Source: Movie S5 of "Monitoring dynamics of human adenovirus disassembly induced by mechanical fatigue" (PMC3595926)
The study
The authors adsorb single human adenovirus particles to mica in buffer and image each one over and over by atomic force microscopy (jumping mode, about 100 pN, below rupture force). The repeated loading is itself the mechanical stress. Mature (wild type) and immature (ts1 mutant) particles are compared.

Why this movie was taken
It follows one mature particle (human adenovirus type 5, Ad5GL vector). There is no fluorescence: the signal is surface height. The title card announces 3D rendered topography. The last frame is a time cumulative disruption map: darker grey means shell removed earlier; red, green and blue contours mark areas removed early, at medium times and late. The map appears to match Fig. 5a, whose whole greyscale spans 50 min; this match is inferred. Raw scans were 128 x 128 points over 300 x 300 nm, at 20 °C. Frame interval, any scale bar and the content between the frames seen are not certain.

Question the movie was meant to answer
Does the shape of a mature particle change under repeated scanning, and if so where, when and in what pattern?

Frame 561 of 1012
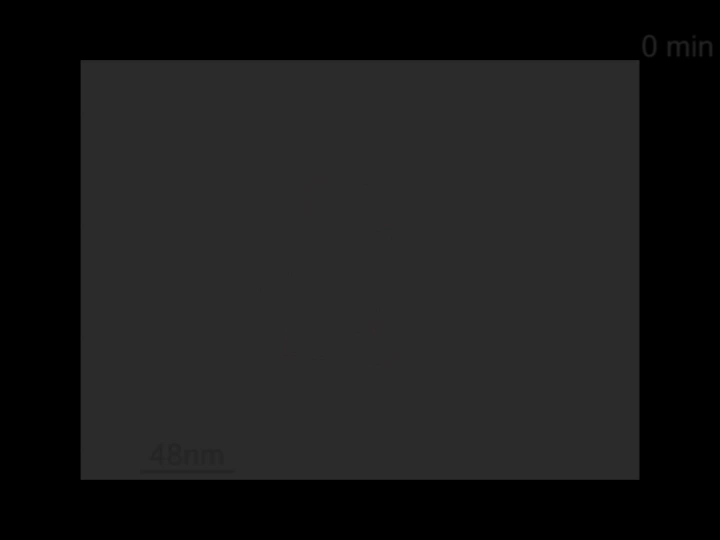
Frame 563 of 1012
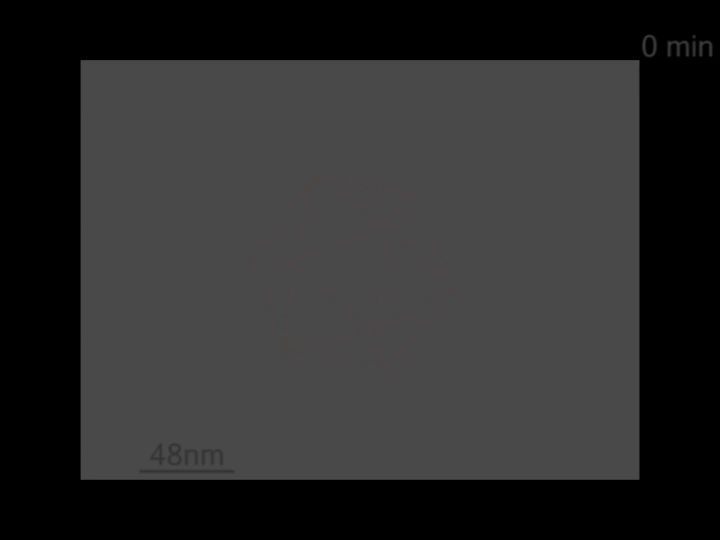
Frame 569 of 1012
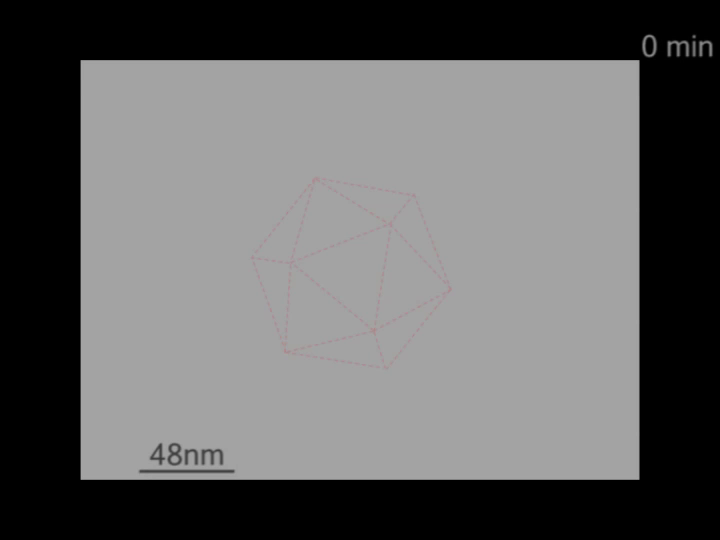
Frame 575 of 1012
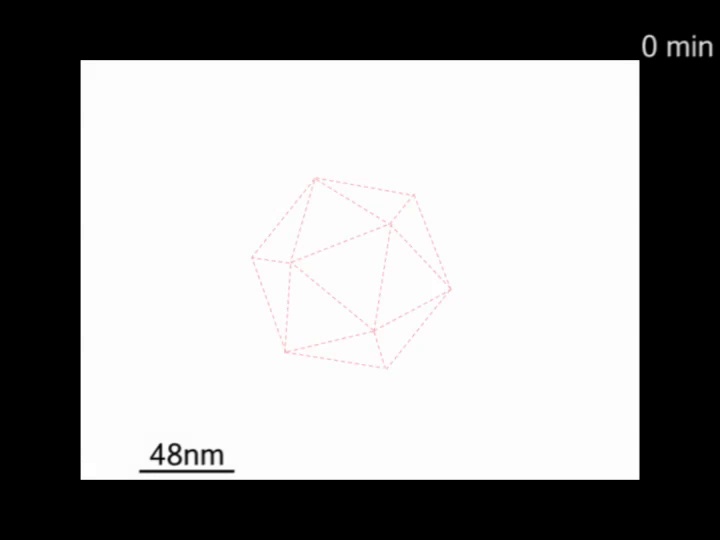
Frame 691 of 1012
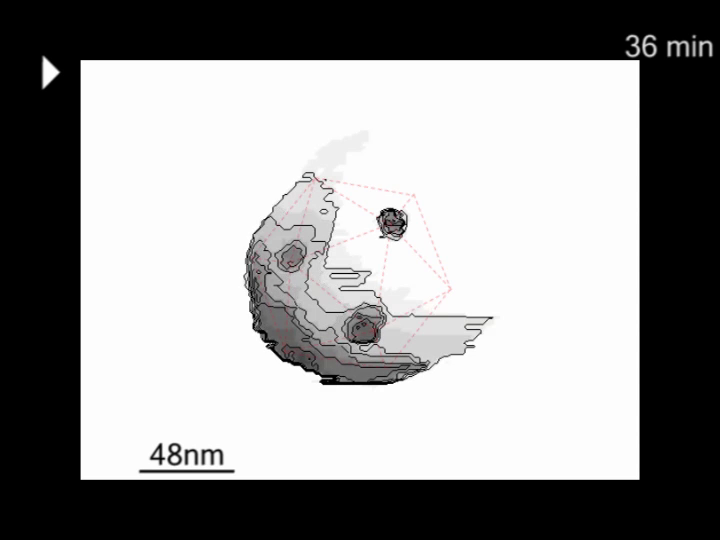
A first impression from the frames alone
Penton release ignores the growing breach, while hexon loss follows it. Seen: the first two patches appear together at 6 min, at two neighbouring vertices (the flank vertex and the near upper-facet corner). By 17 min the next patch is at the far upper-facet corner, away from the damaged flank. The corner beside the flank crescent is marked only later, in the 22 min map, and the topography annotates it at 20 min. Grey wall loss, by contrast, grows as one continuous crescent from the flank. Inference: two failure modes may coexist, with near-independent fatigue of vertex plugs and contact-driven loss of hexons. If a breach strongly weakened neighbouring vertices, the corner beside it should have gone before the far one. Notes 14 and 15 stress the isolated hole, but not that the release order itself argues against penton loss being triggered by nearby damage. One particle with four events cannot establish independence.

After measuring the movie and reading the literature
Virus corner plugs' loss order proves little
In one adenovirus worn down by a scanning tip, a corner plug far from the growing hole disappeared just one scan before the plug beside it, which is too small a difference to tell whether nearby damage matters.

The test this claim needs, penton order against breach position in many particles, cannot be run here: 2 of 5 particles offer a usable choice. In both, the vertex beside the flank vacancy went last, which chance gives a quarter of the time.

An adenovirus has twelve vertex plugs, the pentons, in a wall of hexons. Repeated light scanning removes both. The claim is that plugs go without regard to the growing breach, because a far corner failed before the corner beside the damage.

The order is real in the maps. Flank vertex and near facet corner are marked together at 6 min, the far corner at 14 min, and the corner beside the crescent last. Wall loss grows as one connected region while the far hole stays isolated.

The contrast is smaller than described. The last corner appears in the 17 min map and topography, one scan after the far corner. The scan that decides the order has streaks across the very corner said to lag. Nor is the far corner remote: it is one icosahedral edge from the vacated near corner. What differs is distance to the crescent, 55 against 145 px beforehand.

In the two other mature movies all three facet pentons go before wall loss, so they offer no test. One immature particle offers no asymmetric choice. The other repeats the order, with first marks again about one scan apart. If damage tripled the risk at the adjacent vertex, the seen order would still occur in 25% of particles, or 6% for both. Strong facilitation is mildly disfavoured; independence is not shown.

The source paper supplies most of the biology: pentons go first and sequentially, mature release times are exponential and called stochastic, and one fracture starts at a vacancy and reaches the far vertex last. Fig. 5a shows the sequence coarsely; Figs 1 to 4 do not show order for this particle. The supplementary text was not available. A later study finds exponential penton loss then rupture. I found no test of order against the breach, but a 2021 paper on 'Long-range cooperative disassembly' is cited in a review and could not be opened, so novelty is not secure.

Verdict: order partly confirmed, with a wrong time for the last event; the two stages are already described; the independence argument is undecided.

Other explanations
(1) Moderate facilitation by nearby damage, masked by chance, about 18%. FOR: hazard ratio 2 gives the seen order in 33% of particles; gamma went one scan after the wall came within 26 px. AGAINST: order reversed in 2 of 2 testable particles.
(2) True independence of vertex failure from the breach (the reader's reading). FOR: isolated delta hole, exponential release. AGAINST: not separable from rival 1 with 2 particles. It is one way the best explanation could be true, not a demonstrated result.
(3) Scan artefact: gamma was lost in the same scan as delta, hidden by streaks, about 10%. FOR: streak rows cross gamma at 14 min. AGAINST: no rim at gamma until frame 143, and the map has 0-1 changed px there until 629.
(4) Breach protects neighbours by relieving stress, or long-range coupling, about 7%. FOR: 2 of 2 reversed orders. AGAINST: chance 0.25.
(5) Scan direction or tilt sets the order. AGAINST: by eye no common direction across the five movies; not tested statistically.

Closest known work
Nearest opened: PMC3595926 (source): same particle and map; stochastic penton loss and a single fracture front; no test of whether the next penton is nearest the breach.
PMC10081844 (opened in part): Ad5-wt and Ad5-deltaV in the same assay, 7 and 6 particles; facet pentons lost sequentially with exponential decay, then gradual rupture. Same two stages; no neighbour analysis in the passages read.
PMC13031453 (passages only): AFM review; cites 'Long-range cooperative disassembly and aging during adenovirus uncoating' (Phys Rev X 2021, doi 10.1103/PhysRevX.11.021025). By title the most direct prior work; not found in the open collection, contents unchecked, may already answer or contradict the claim.
PMC8156859 (passages only): nothing on order found.
PMC6755088: not in the open collection.
Left as new: only the proposed order-versus-breach test, which has 2 particles and no conclusion.

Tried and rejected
Treating the gamma mark as a 22 min event: rejected, onset is 17 min. Treating delta as far from all damage: rejected, it shares an edge with vacated beta. Pooling all five movies: only two offer a choice between a breach-adjacent and a non-adjacent vertex. A consistent direction of loss: not seen by eye. The scale-bar measure in a check picked the frame border and was discarded; scale uses the bar in a check. Raw heights are not available, only rendered frames and binarised maps.

